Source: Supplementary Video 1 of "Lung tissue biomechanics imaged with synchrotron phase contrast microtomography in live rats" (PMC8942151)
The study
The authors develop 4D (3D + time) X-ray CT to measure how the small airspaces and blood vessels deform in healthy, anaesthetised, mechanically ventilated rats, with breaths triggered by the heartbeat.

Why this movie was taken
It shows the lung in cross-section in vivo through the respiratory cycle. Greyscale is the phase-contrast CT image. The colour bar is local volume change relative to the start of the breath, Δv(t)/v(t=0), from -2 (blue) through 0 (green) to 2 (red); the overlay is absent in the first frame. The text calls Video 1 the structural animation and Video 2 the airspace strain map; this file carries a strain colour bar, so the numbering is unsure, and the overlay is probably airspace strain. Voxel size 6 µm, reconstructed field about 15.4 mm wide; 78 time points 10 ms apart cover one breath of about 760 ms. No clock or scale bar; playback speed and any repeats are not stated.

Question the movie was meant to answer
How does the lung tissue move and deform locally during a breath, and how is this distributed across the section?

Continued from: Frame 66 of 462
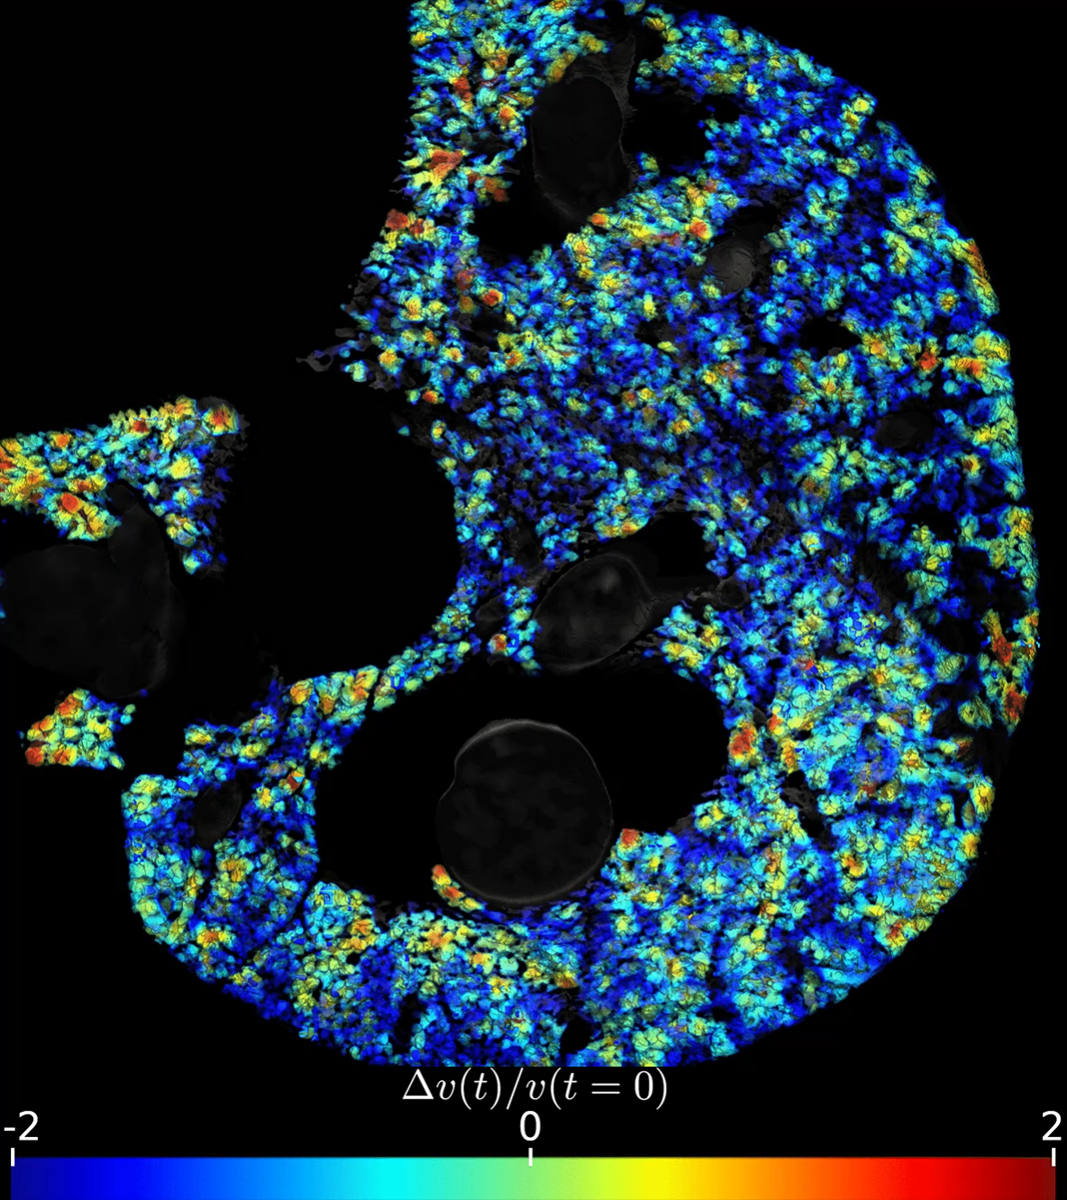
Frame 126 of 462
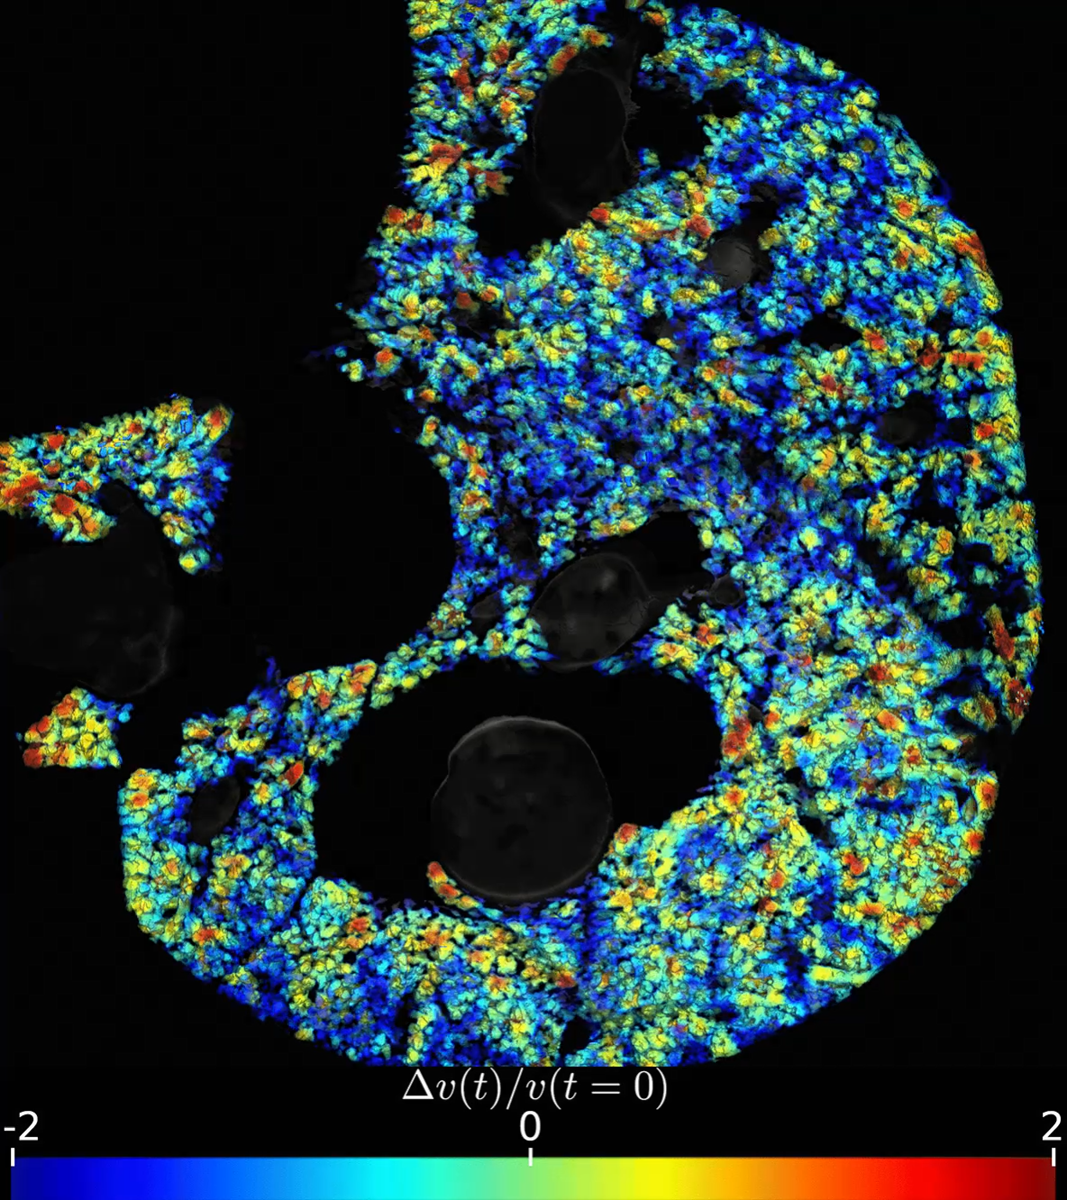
The lung fills through most of this interval, then mapped strain levels off near 200 ms as the heart begins to refill. Strain climbs until about 180–190 ms, changes little, and eases slightly in some central and subpleural clusters by the end. This is probably not end-inspiration: in the matching greyscale scan the rib cage is still lifting without a break. The heart's profile there reaches its minimum, about 68% of its start, near 140 ms and begins to enlarge again, faster from about 200 ms.

Expansion is greatest beneath the pleura and in the parenchyma beside the largest bronchus, whose calibre widens only by about 5% in area. The central mesh partly catches up, so delayed filling probably contributes, but many of its airspaces stay low, which keeps locally stiffer or more constrained tissue possible.

Late on, the small separate lobe draws back and the inner-margin spur fades from the section. Both had been drawn toward the contracting heart, so their retreat is best explained by cardiac refilling, which presses locally on the lung and may offset part of the rise in strain.

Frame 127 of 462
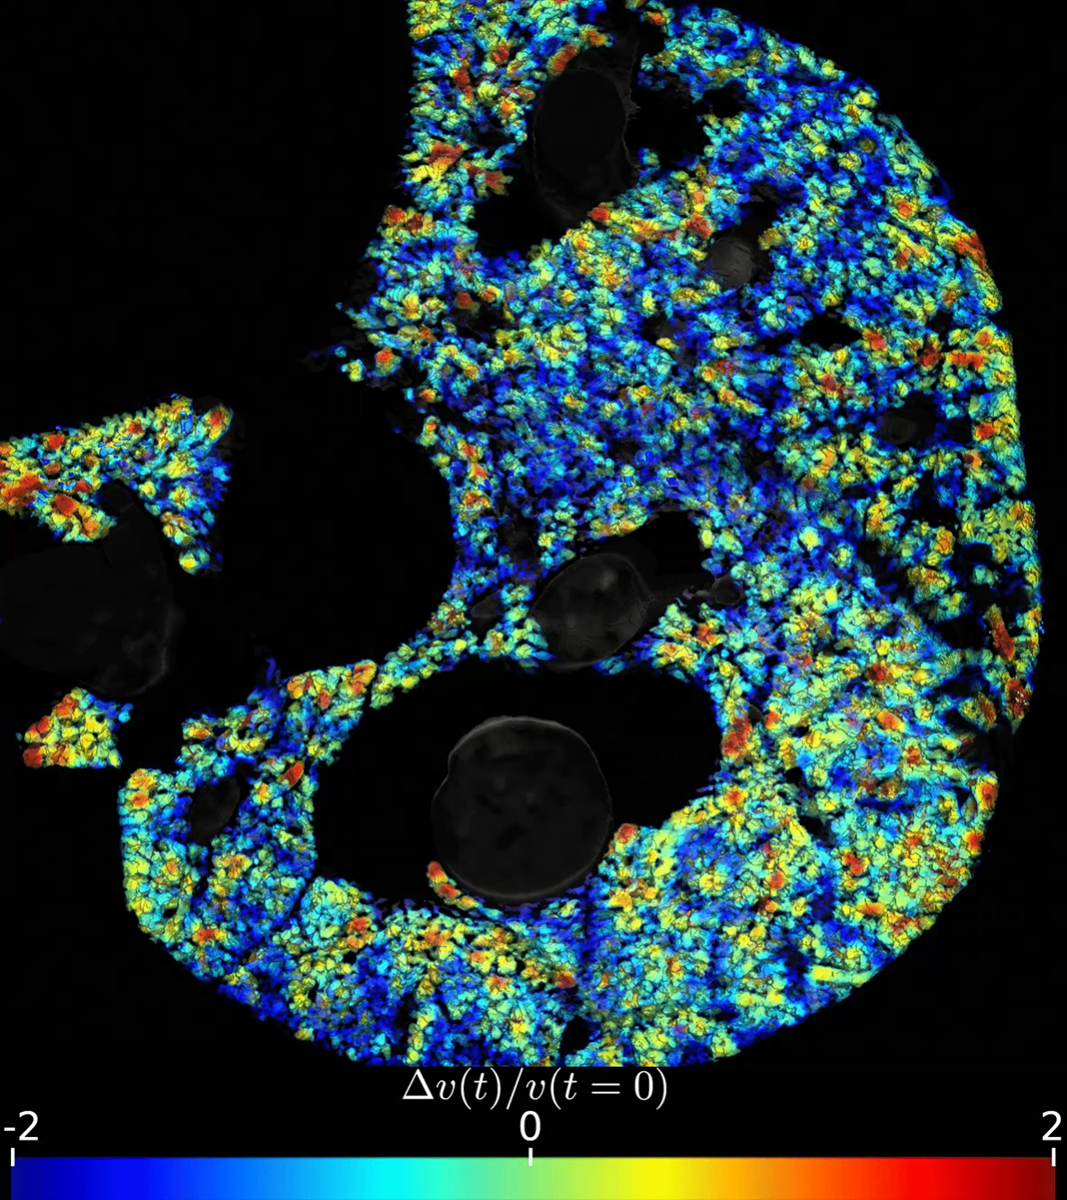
The lung does not visibly change over this single frame. The mesh, bronchi and margins hold their positions, and the strain pattern is the same airspace by airspace, with strongly expanded clusters still bordering low ones in the central parenchyma. Because one 10 ms step appears to last about six frames, this is the same moment of the breath.

The stillness therefore does not test what levelled the strain just before. A sustained fall in strain across the whole section, with the rib cage and margins drawing inward, would point to expiration; a shove confined to the lung beside the heart would fit cardiac refilling better.

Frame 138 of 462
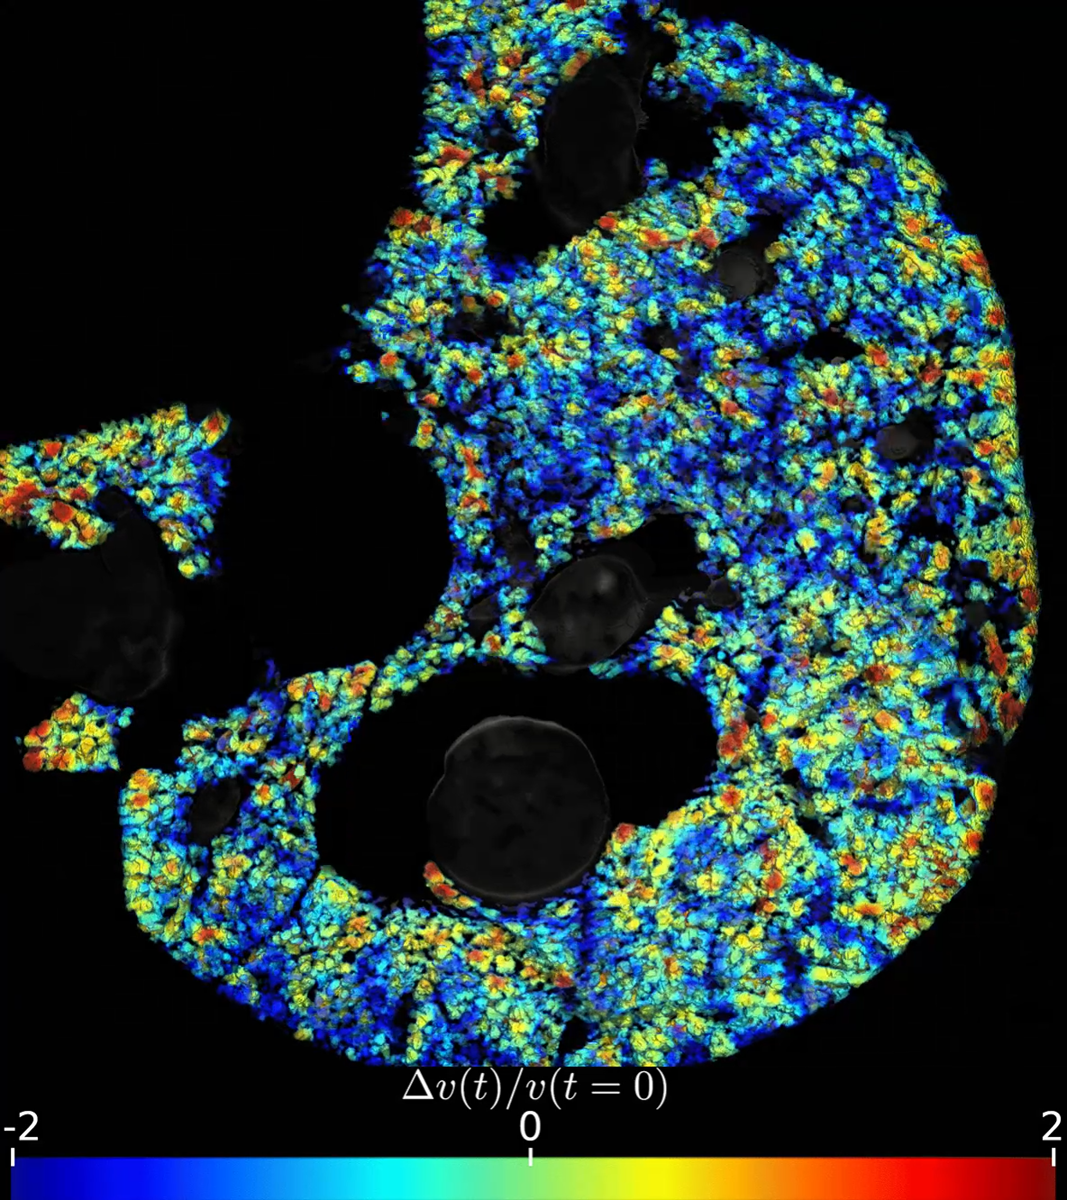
The heart is refilling quickly and pushing the lung away. Over two 10 ms steps, to about 230 ms, the bronchi and inner margin of the heart-side lobe move together about 0.2 mm away from the heart, toward the fissure and the largest bronchus, which barely moves. In the matching greyscale scan the heart's profile enlarges from about 78% to 86% of its starting size in the same steps, as expected of rapid ventricular filling.

The lung has not begun to deflate: strain beneath the pleura and around the largest bronchus is nearly unchanged, and the rib cage is still lifting. So one-sided displacement without general strain loss is a cardiac push on a lung that is still being inflated.

The two main lobes take this push differently. Tissue on the heart's side of the fissure moves toward it several times farther than tissue just beyond it, so the lobes shear and probably slide along their facing pleural surfaces, which spares the lung around the largest bronchus. Some central airspaces read higher, but their pattern reshuffles where tissue moves most, so different airspaces are also entering the plane.

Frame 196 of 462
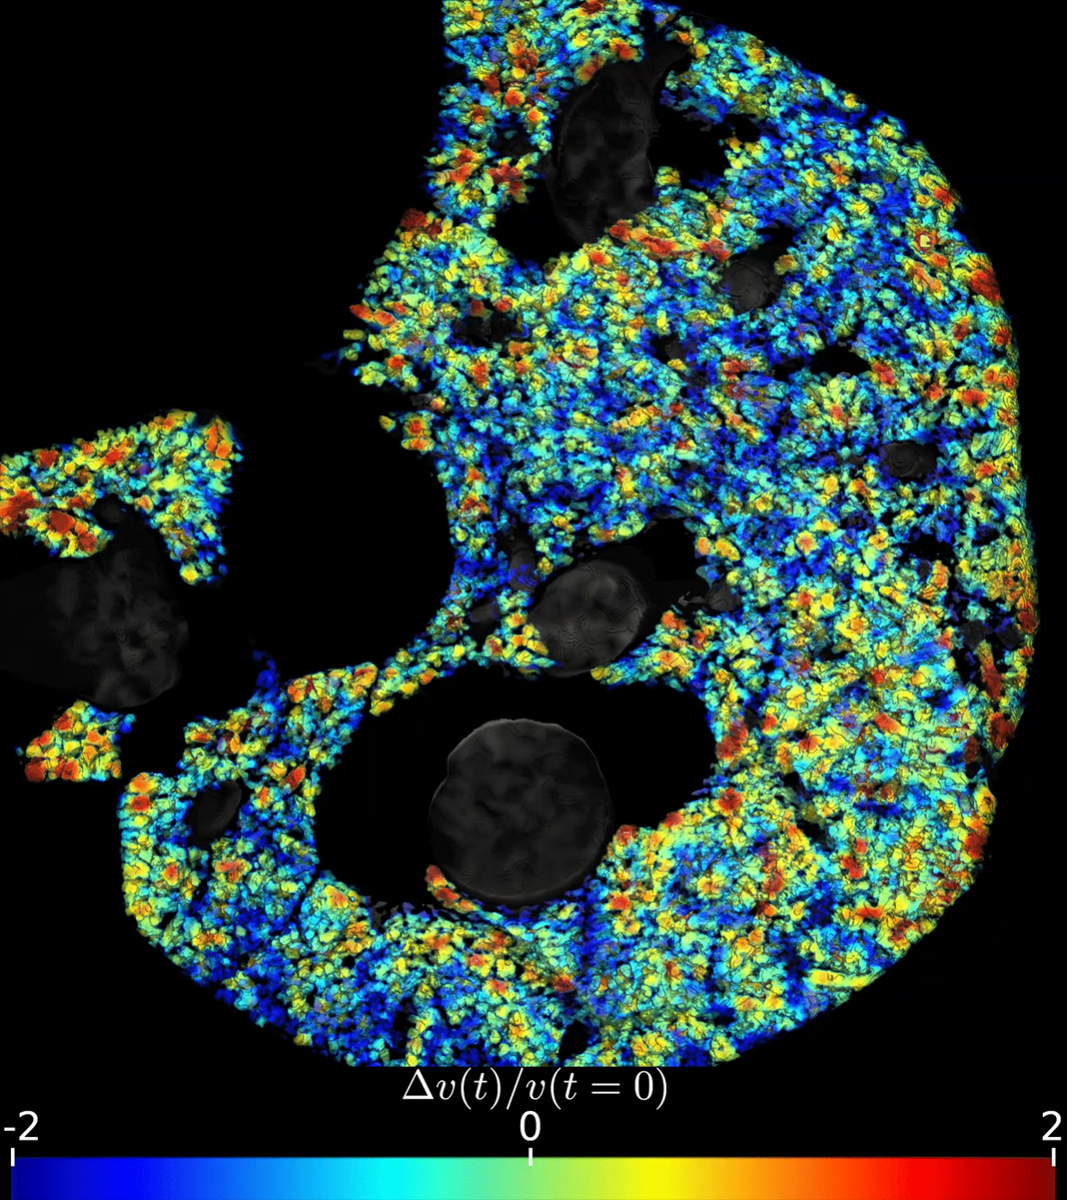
The lung is still being inflated. Over roughly 90 ms strain climbs through the central mesh and around the largest bronchus, then levels off over the last 10–20 ms, about 320 ms into the breath. The earlier pause was therefore not end-inspiration. In the matching greyscale scan the rib cage goes on lifting over the same time, more and more slowly, as expected when airway pressure nears balance with recoil.

The heart-side bronchi and the separate lobe keep drifting away from the heart, slowing as they go. The heart's profile enlarges from about 86% to 94% of its start, so slow filling after the first rapid rush explains the drift and its slowing. The largest bronchus and the pleural border barely move. The heart-side lobe is therefore squeezed within the section while its airspaces gain volume, so they probably lengthen along the body axis as inflation pushes the diaphragm away. New gaps near the inner margin also suggest tissue sliding through the plane.

The central mesh beyond the fissure gains late, after the heart has refilled, which supports delayed filling or release from local distortion. Low airspaces still border expanded clusters, so local stiffness remains plausible.

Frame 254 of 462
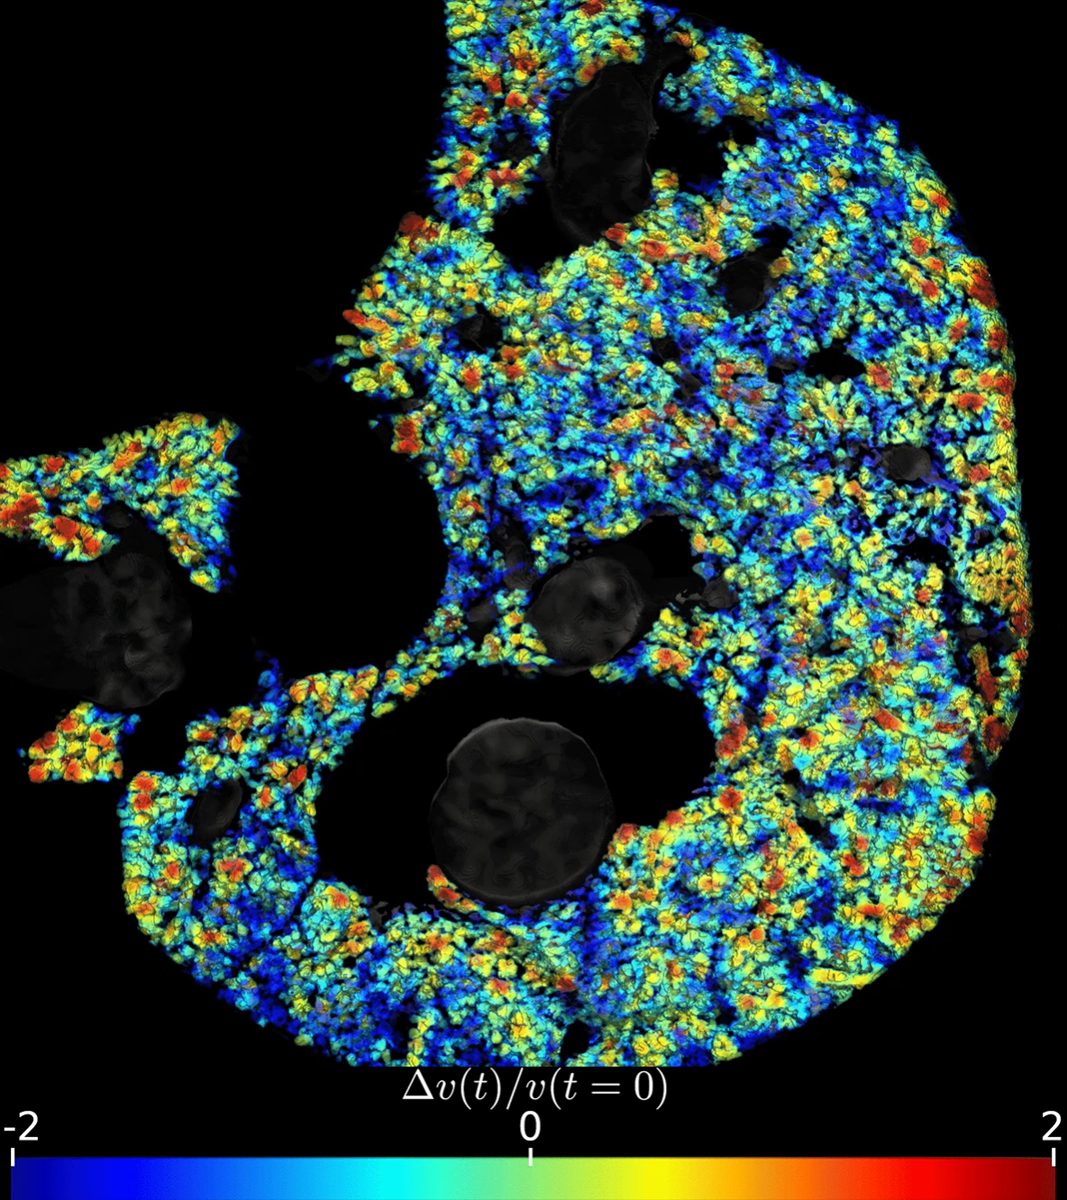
The lung is holding its inflation. Over roughly 100 ms, to about 420 ms into the breath, the strongly expanded clusters beneath the pleura and beside the largest bronchus largely persist. In the matching greyscale scan the rib cage stays at its highest position until about 410 ms and only then starts to drop. Airway pressure is probably near its peak and balanced by elastic recoil and surface tension, although the frames do not show pressure.

A smaller motion rides on this plateau. The separate lobe is pushed about 0.2 mm away from the heart over some 40–50 ms, pauses, then mostly returns, keeping its high strain. Mapped strain across the section dips slightly and recovers with it. A reversible shove without rib-cage movement fits the heart better than deflation; the heart is already almost full, so a late top-up by atrial contraction is a likely cause. The inner margin of the lobe around the largest bronchus bulges a little into the gap and largely stays there, so the lobes do not move as one body.

Low airspaces still border expanded ones in the central mesh. With filling nearly stopped, delay explains less of this unevenness, which strengthens the case for lasting differences in local stiffness or support.

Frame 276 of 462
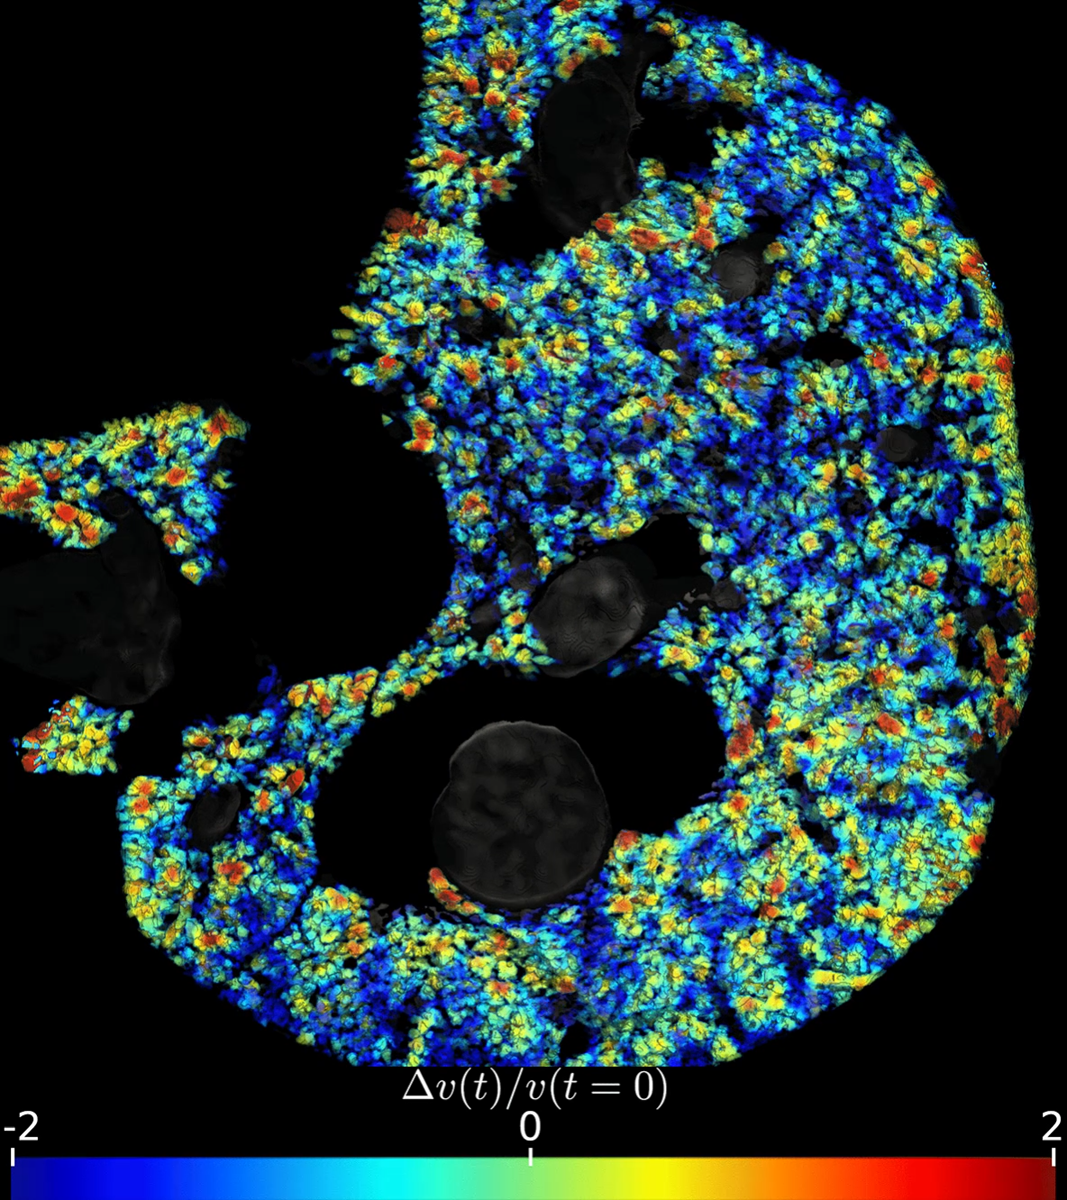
The lung exhales while the heart contracts again. Over four 10 ms steps, to roughly 460 ms, strain falls across the parenchyma, most clearly in the central and heart-side tissue, and low airspaces there begin to drop out of the map. In the matching greyscale scan the rib cage drops through about half its range in the same steps, so this is true expiration. Once the ventilator lets airway pressure fall, stretched elastin and collagen, with surface tension, drive gas out without muscular effort.

The heart-side bronchi and inner margin move together about 0.2 mm back toward the heart. The heart's profile shrinks from about 94% to 84% of its start, so this return is mainly a cardiac pull that happens to coincide with exhalation. The same movement began the breath, near 40 ms, about 380 ms earlier, which would be one beat.

Emptying is uneven. Clusters beneath the pleura and around the largest bronchus stay expanded longer, and that bronchus barely moves. The central mesh just beyond the fissure, which gained late, is among the first to lose strain, so slow airways alone explain it poorly; local stiffness or tethering fits better, though cardiac distortion and tissue sliding through the section may contribute.

